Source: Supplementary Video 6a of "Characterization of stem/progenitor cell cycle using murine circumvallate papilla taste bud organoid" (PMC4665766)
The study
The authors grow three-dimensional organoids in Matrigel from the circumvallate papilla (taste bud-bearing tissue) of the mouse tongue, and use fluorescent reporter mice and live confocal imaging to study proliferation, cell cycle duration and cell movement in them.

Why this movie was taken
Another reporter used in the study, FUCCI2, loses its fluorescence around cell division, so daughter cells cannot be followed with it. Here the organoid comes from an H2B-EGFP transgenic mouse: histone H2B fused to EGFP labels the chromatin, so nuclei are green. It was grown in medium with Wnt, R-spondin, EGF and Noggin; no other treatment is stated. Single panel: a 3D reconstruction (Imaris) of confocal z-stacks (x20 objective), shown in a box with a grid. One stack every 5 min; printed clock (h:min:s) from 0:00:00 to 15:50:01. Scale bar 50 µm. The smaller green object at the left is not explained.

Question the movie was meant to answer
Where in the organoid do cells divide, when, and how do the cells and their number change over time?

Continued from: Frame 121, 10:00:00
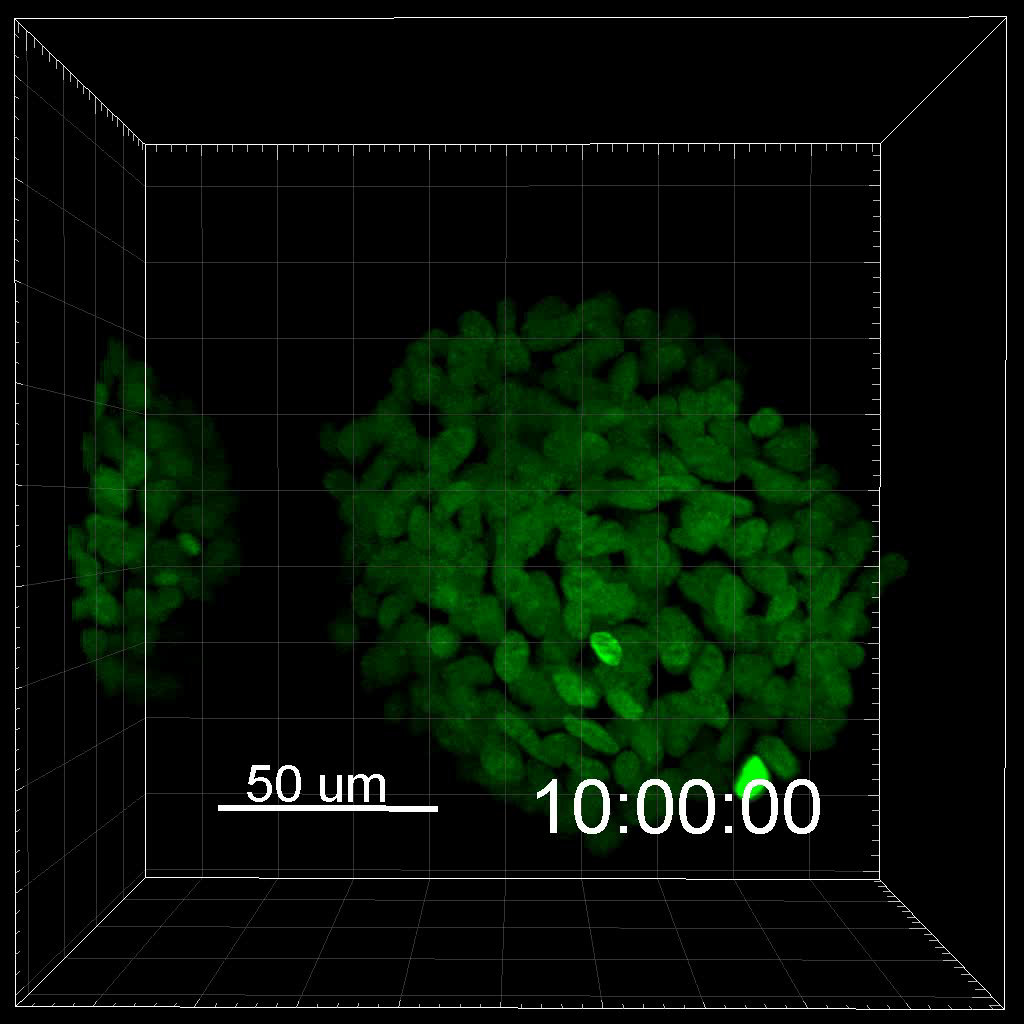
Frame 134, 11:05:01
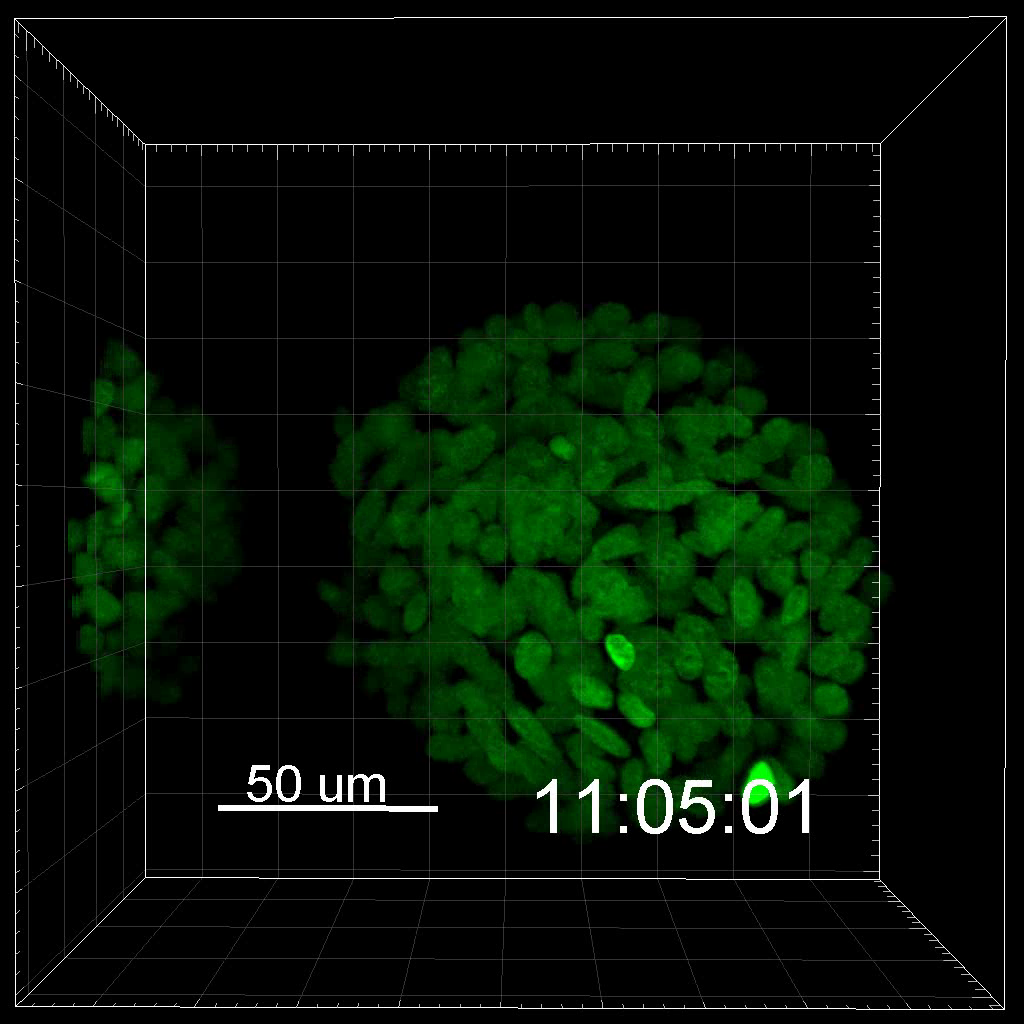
Progenitors keep dividing through this hour, with three anaphases within about 25 minutes. On the flank facing the smaller organoid, one cell's chromatin is in threads at 10:20:00 and forms a plate at 10:30:00. By 10:35:00 two bars lie about 11–12 µm apart.

At the very edge of the same flank, clumped chromatin at 10:30:00 splits by 10:45:00 into two bars about 10–11 µm apart, reaching 13 µm by 10:50:00. This spindle runs along the rim, so both daughters stay in the outermost layer, where they can still be made out at 11:05:01.

In the upper half, two bars about 13 µm apart appear at 11:00:01. At 11:05:01 only one remains bright, as a compact body about 5 µm across, while its partner is faint, so this is late anaphase or telophase rather than a new condensation.

In the smaller organoid, the anaphase pair dims between 10:05:00 and 10:20:00, fitting decondensation. Near the upper rim, a nucleus looks granular but does not change, so prophase is unlikely so far.

The cells also repack. A dark gap above the mottled bright nucleus closes by 10:30:00 as nuclei occupy it, suggesting a space between shifting nuclei rather than a stable lumen. The protruding nucleus now lies nearly flush with the rim, which favours slight rotation or reshaping over extrusion. Both bright nuclei remain undivided.

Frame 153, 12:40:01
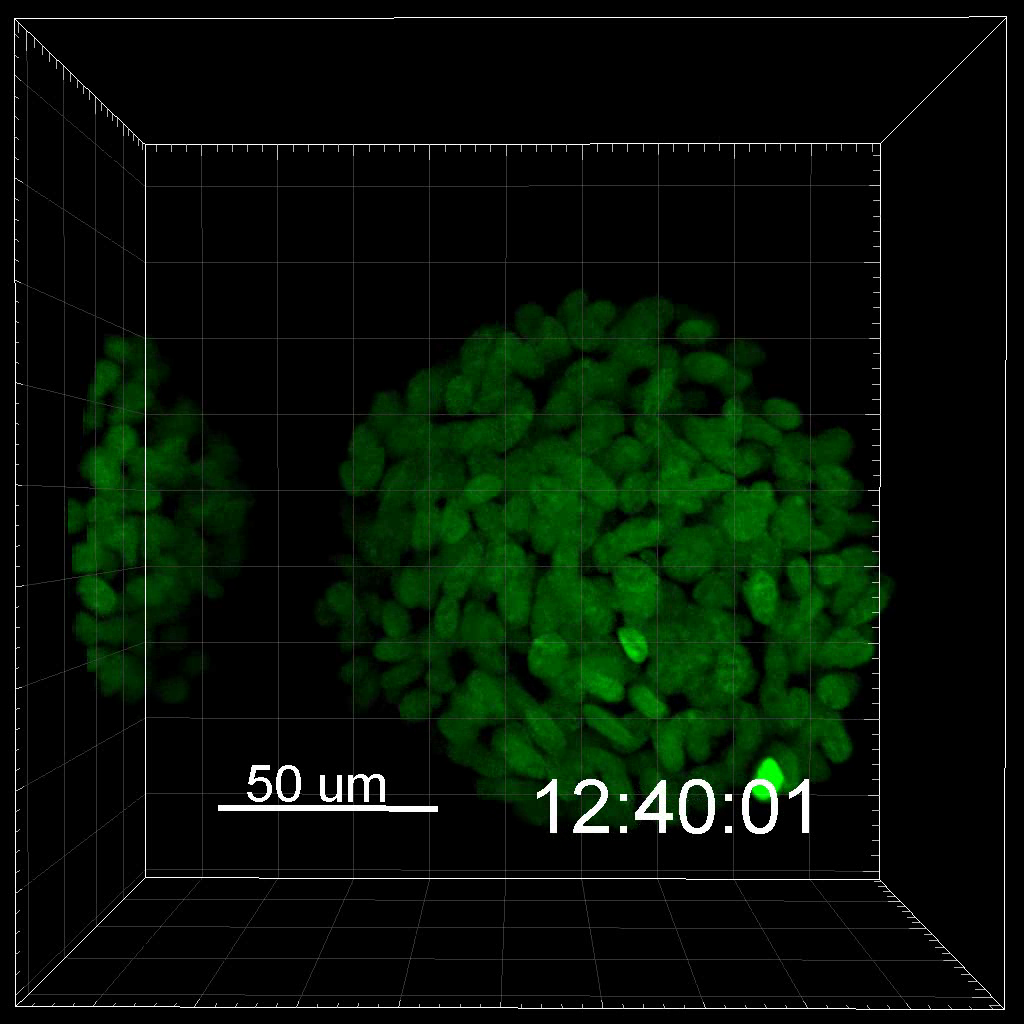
Progenitors in the main organoid now pass through a real lull: after the pair of 11:00, no readable separation appears for about an hour and a half, although divisions hidden by other nuclei could be missed. The compact sister set in the upper half rounds and dims by 11:15:01, as a daughter nucleus decondensing would.

Division then resumes in the upper middle. Chromatin turns thread-like at 12:20:01 and forms an irregular band about 12 µm long at 12:25:01. At 12:35:01 two compact bodies lie about 15 µm apart on either side of it, as in late anaphase, and both are faint by 12:40:01. In the smaller organoid, a bar at 12:15:01, probably a metaphase plate, gives way at 12:25:01 to two bars about 13 µm apart, another clear anaphase.

On the lower flank, chromatin stays mottled or granular for much of the interval without dividing, so textured interphase chromatin is likelier than slow prophase.

Near-surface cells shift together by about 3–7 µm away from the smaller organoid while the edge nucleus moves less. That favours slight whole-organoid rotation over individual migration. The mottled bright nucleus dims although its neighbours do not, so general bleaching is not enough; a change in depth or tilt, or gradual loss of label, would fit. Both bright nuclei remain undivided.

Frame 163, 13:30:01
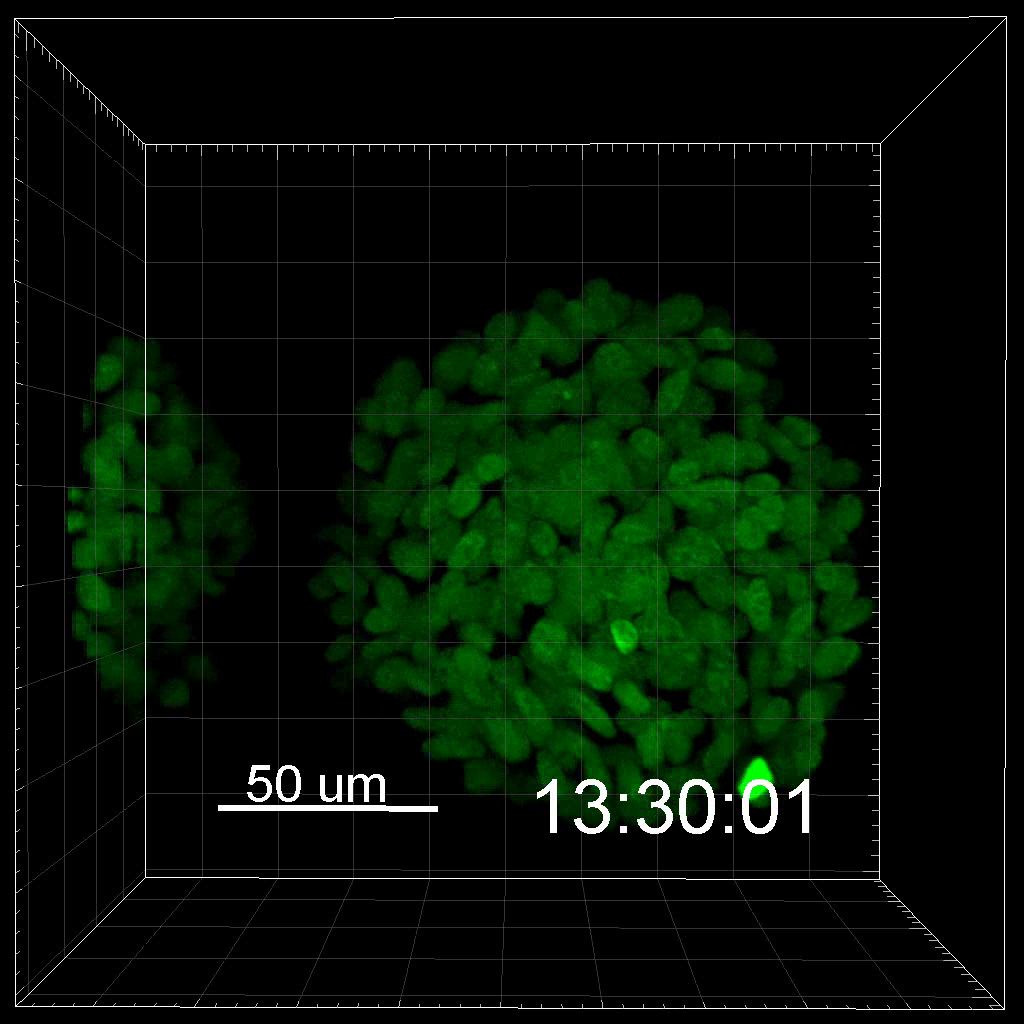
Progenitors of the main organoid show no convincing anaphase during these 50 minutes, so either few divide or their brief separations are missed. Most nuclei keep smooth or mottled interphase chromatin. The smaller organoid is not paused: on its far side, one cell's chromatin is in threads at 13:20:01 and compact at 13:25:01, and by 13:30:01 it forms two bodies about 7 µm apart, as in early anaphase.

A speck about 2 µm across stands out in the upper part from 13:15:01, within the outline of an oval nucleus. It is too small for a metaphase plate. It might be a dense chromatin focus in that nucleus or a fragment from a dying cell lying over it.

The cells meanwhile keep repacking. From about 13:05:01, a dark gap becomes clearer beside the mottled bright nucleus, and another is evident on its opposite side by 13:30:01. Both are probably spaces between shifting cells, as with the earlier gap that closed. Upper nuclei move 3–6 µm away from the smaller organoid, those on the flank facing it move 3–7 µm toward the top, and lower ones move 1–3 µm toward it. Those directions fit the organoid turning by about 3° as a unit.

The mottled nucleus looks rounder, with a brighter border around a paler centre. Changed tilt or chromatin reorganisation could explain this. It and the edge nucleus remain undivided.

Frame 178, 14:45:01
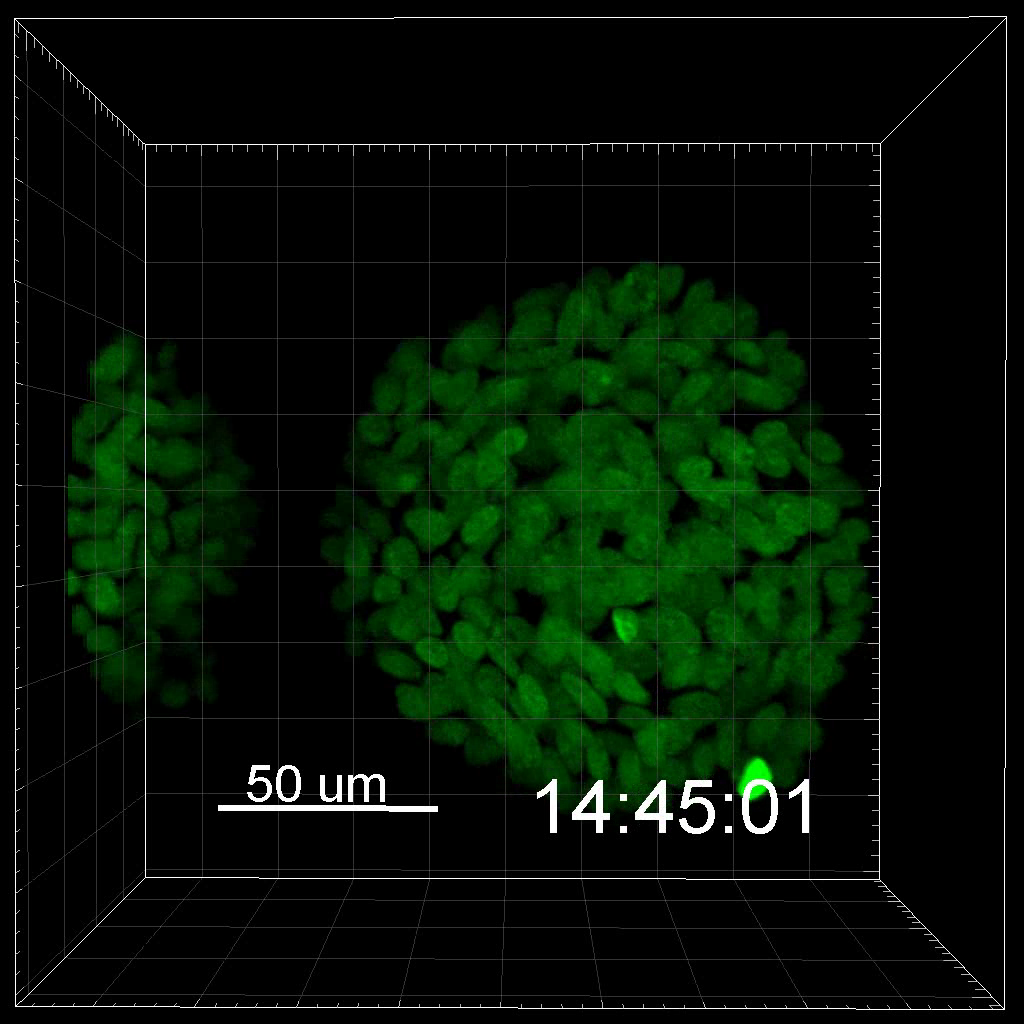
Progenitors resume visible mitosis after the quiet spell, with four cells separating chromosomes within 25 minutes. The widest pair lies beside the mottled bright nucleus. Its chromatin is a ragged clump with a projecting arm at 14:10:01, probably prometaphase; at 14:20:01 two bars lie about 14–15 µm apart, showing late anaphase. The dark space between them is probably the dividing cell's unlabelled cytoplasm. Both bars dim by 14:30:01 and blend in by 14:45:01, as decondensing daughter nuclei would.

On the side facing the smaller organoid, three others follow the same course. One is granular at 13:55:01 and shows two bars about 10 µm apart at 14:05:01 and 12 µm at 14:10:01. Another, at the lower rim, has a lined border at 14:00:01 and two bodies 13 µm apart at 14:20:01, one at the surface. The third, near the flank, is clumped at 14:20:01 and has two bars about 13 µm apart at 14:30:01. Chance or shared ancestry could explain this clustering. At the top, a further nucleus is in coarse threads by 14:45:01.

The smaller organoid also has a clear anaphase, with two bars 12 µm apart at 13:45:01. Upper cells move together by 7–9 µm away from it while the bright edge nucleus stays nearly still, again suggesting whole-organoid rotation. The small speck travels with the nucleus it lies over. Both bright nuclei remain undivided.

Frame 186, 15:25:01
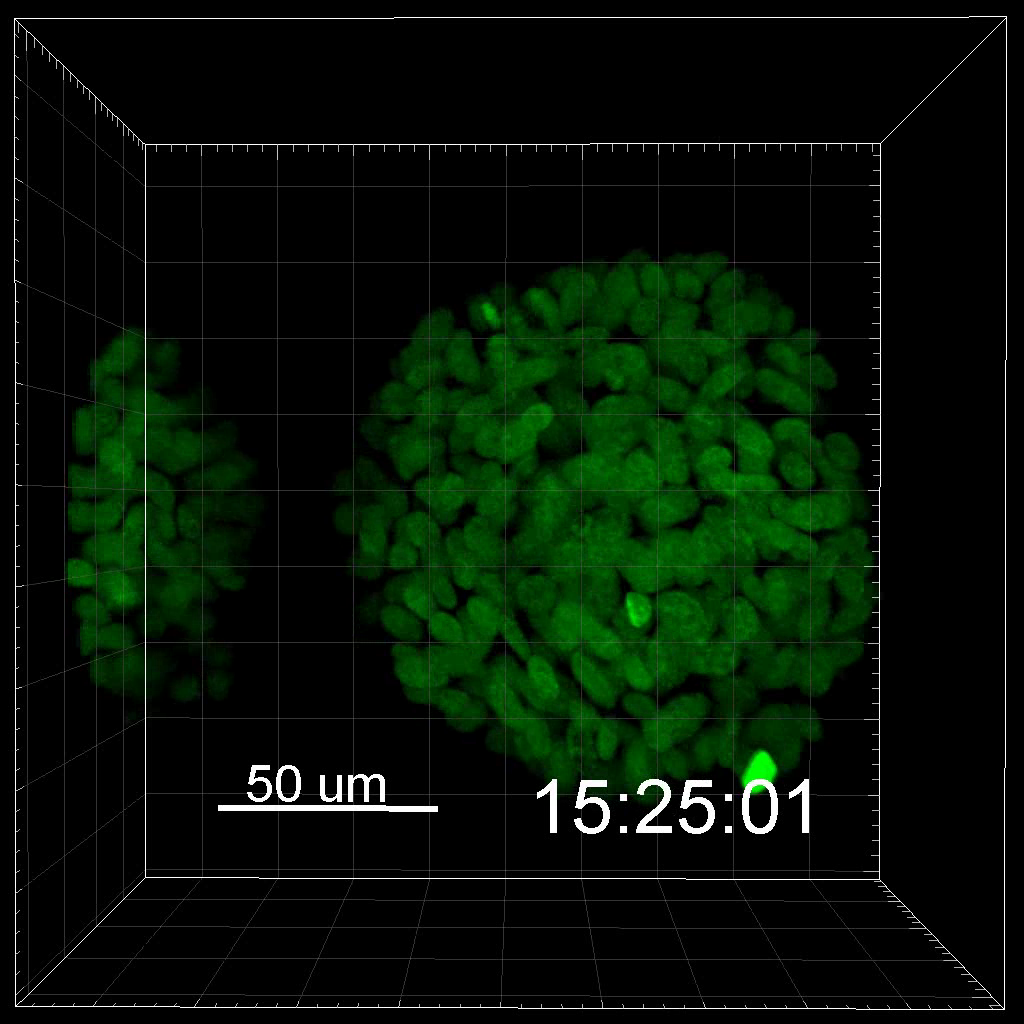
A progenitor near the upper rim, on the side facing the smaller organoid, probably reaches anaphase just as the interval ends. Its chromatin stands out as a granular patch at 15:05:01 and stays clumped for 15 minutes. By 15:25:01 two bodies lie about 10 µm apart on either side of that site, so the sisters would have separated within five minutes. One body is much sharper, so the pairing still needs two re-formed nuclei to confirm it. Just inward, a ragged bar about 8 µm long appears by 15:20:01, perhaps a neighbour's metaphase plate.

Two other mitotic figures lie at the upper rim, without a readable outcome. The threaded nucleus at the top condenses into a short bright body at 14:55:01 that is soon lost. On the side away from the smaller organoid, a short bar appears at 15:00:01 and fades by 15:15:01, as one sister set might if its partner were hidden.

A large nucleus beside the mottled bright one now has a granular outline; early prophase is possible, but similar texture has not always led to division.

The upper cells move together by about 8 µm, the edge nucleus by about 2 µm, continuing the rotation. The central gap closes by 15:20:01, again favouring repacking over a stable lumen, and the small speck disappears between 15:15:01 and 15:20:01. Both bright nuclei remain undivided.

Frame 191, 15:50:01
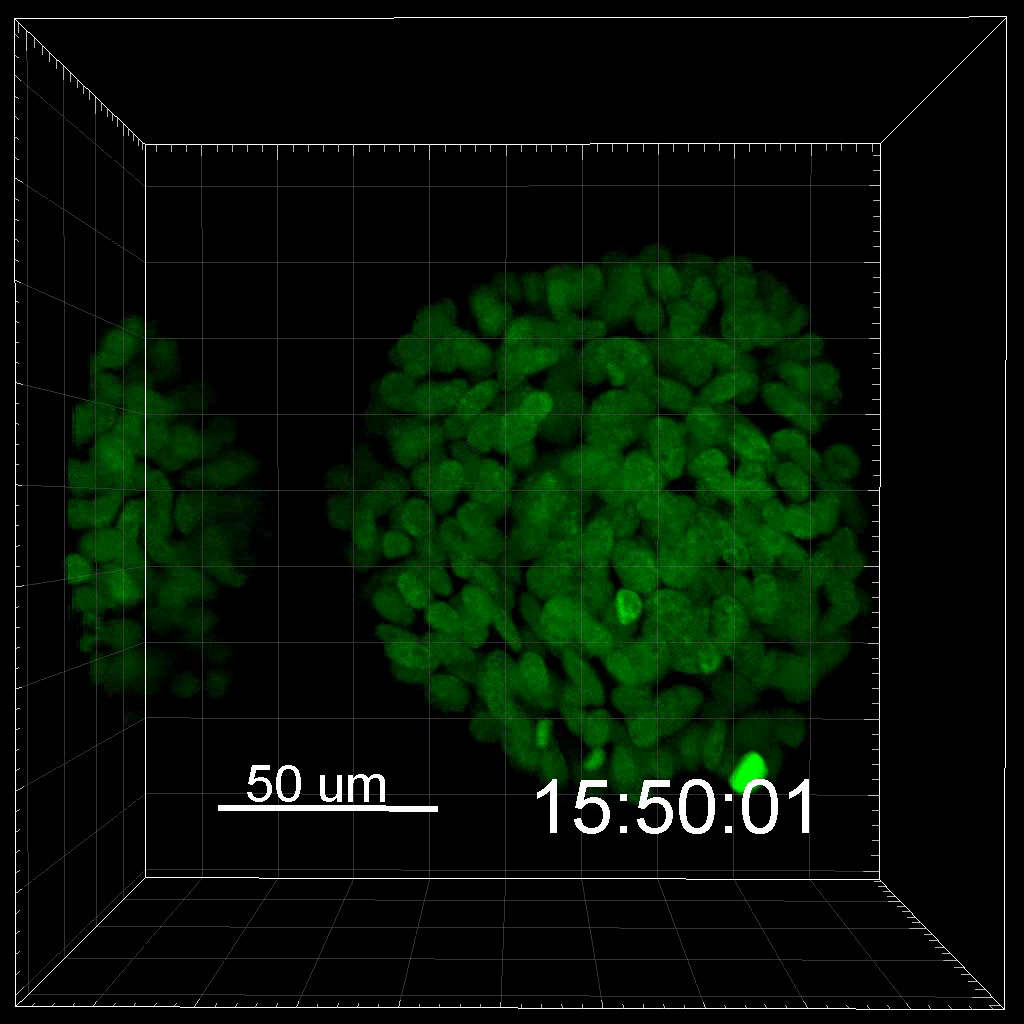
A progenitor near the lower rim divides just as the movie ends. Its chromatin is granular at 15:25:01, probably condensing, then forms a thin bar by 15:40:01, as expected of a metaphase plate seen side-on. At 15:45:01 two short bars lie about 8–9 µm apart, widening to 13 µm by 15:50:01 as the anaphase spindle carries the sister chromatids apart. Recording stops before the daughter nuclei re-form.

Near the upper rim, the suspected metaphase bar is followed by its own pair, about 7–8 µm apart at 15:30:01 and 10 µm at 15:35:01. One sister set fades by 15:45:01 and the other by 15:50:01, as the adjacent division also does, fitting decondensation. The granular nucleus beside the mottled bright one hasn't divided.

Over nearly 16 hours, progenitors divided asynchronously, often near the visible surface, while the organoid widened only slightly, to about 123 µm. Deep divisions could be hidden, so the peripheral pattern remains unproven. Neither persistent bright nucleus divided.

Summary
Wnt, R-spondin, EGF and Noggin keep circumvallate progenitors cycling inside a packed epithelial ball. H2B-EGFP stays on their chromatin, so it shows condensation, alignment and sister separation. The progenitors divided asynchronously for nearly 16 hours. About 32 clear or probable anaphase pairs can be read in the main organoid, the first at 0:55: about 5 in the first 4 hours, 12 from 4 to 8 h, 8 from 8 to 12 h and 7 after that. The longest gaps, about 95 and 90 minutes, lie on either side of a pair at 12:35; there is no pause between 10:00 and 11:00. Where the sequence was visible, condensed threads gave way to separated sisters in about 15 minutes (range 10–20). Sister sets moved 10–15 µm apart and usually blended in within 10–20 minutes. The smaller object, a second organoid, had at least eight anaphases (0:25, 2:35, 5:15, 6:45, 10:00, 12:25, 13:30, 13:45). One bright nucleus vanished between 5:45 and 6:05, probably through cell death. Nuclei repacked and moved together, while the main organoid widened only from about 117 to 123 µm.

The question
The movie answers this partly. "When" is clearest: cells divide throughout, without synchrony, as shown by the pairs at 0:54:60, 5:25:00, 10:50:00 and 15:50:01. Brief anaphases can be missed behind other nuclei, so the counts are minimums. "Where" is less certain. Many clear divisions lie at or within about 15 µm of the rim, but others project over the centre, and overlying nuclei and signal loss with depth hide the interior. A single-plane companion movie of the same organoid shows nuclei through the core, and the two divisions I could recognise there, near 6:20 and 8:10, lie at the rim. A peripheral bias is therefore compatible with the movies but not proven. Visible divisions add about 30 cells against one probable loss, yet nuclei were not counted in three dimensions. Cell cycle duration cannot be measured because no daughter was followed to its next mitosis.

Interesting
First, the bright nuclei behave differently from the rest. The edge nucleus stays compact and undivided throughout, one of two other bright nuclei disappears, and the survivor dims late while its neighbours do not. The edge cell could be dead and condensed, or arrested; its saturated signal hides its texture. I am confident that it persists but unsure why. A viability dye, cleaved caspase-3 and EdU would separate these possibilities.

Second, spindles near the rim often, but not always, lie along it. Of 19 pairs measured toward the periphery, 11 had axes within about 30° of the rim (for example 2:14:60 and 10:50:00), which would keep both daughters in the outer layer. Three pointed nearly inward, including the one at 0:59:60, which would place a daughter deeper. Confidence is low, because spindles pointing toward the viewer are harder to recognise. Measuring axes in the original stacks, with spindle and basement-membrane labels, would test whether orientation feeds cells into the interior.

Third, the organoid turns as a unit. From about 12:40 it rotates by 2–3° per interval while also shifting, and upper cells move 7–9 µm between 13:30 and 14:45 while the edge nucleus hardly moves. The coherent motion is fairly certain. It may be active rotation driven by the cells, or passive settling. Beads in the Matrigel, 3D nuclear tracking and myosin inhibition could distinguish them.

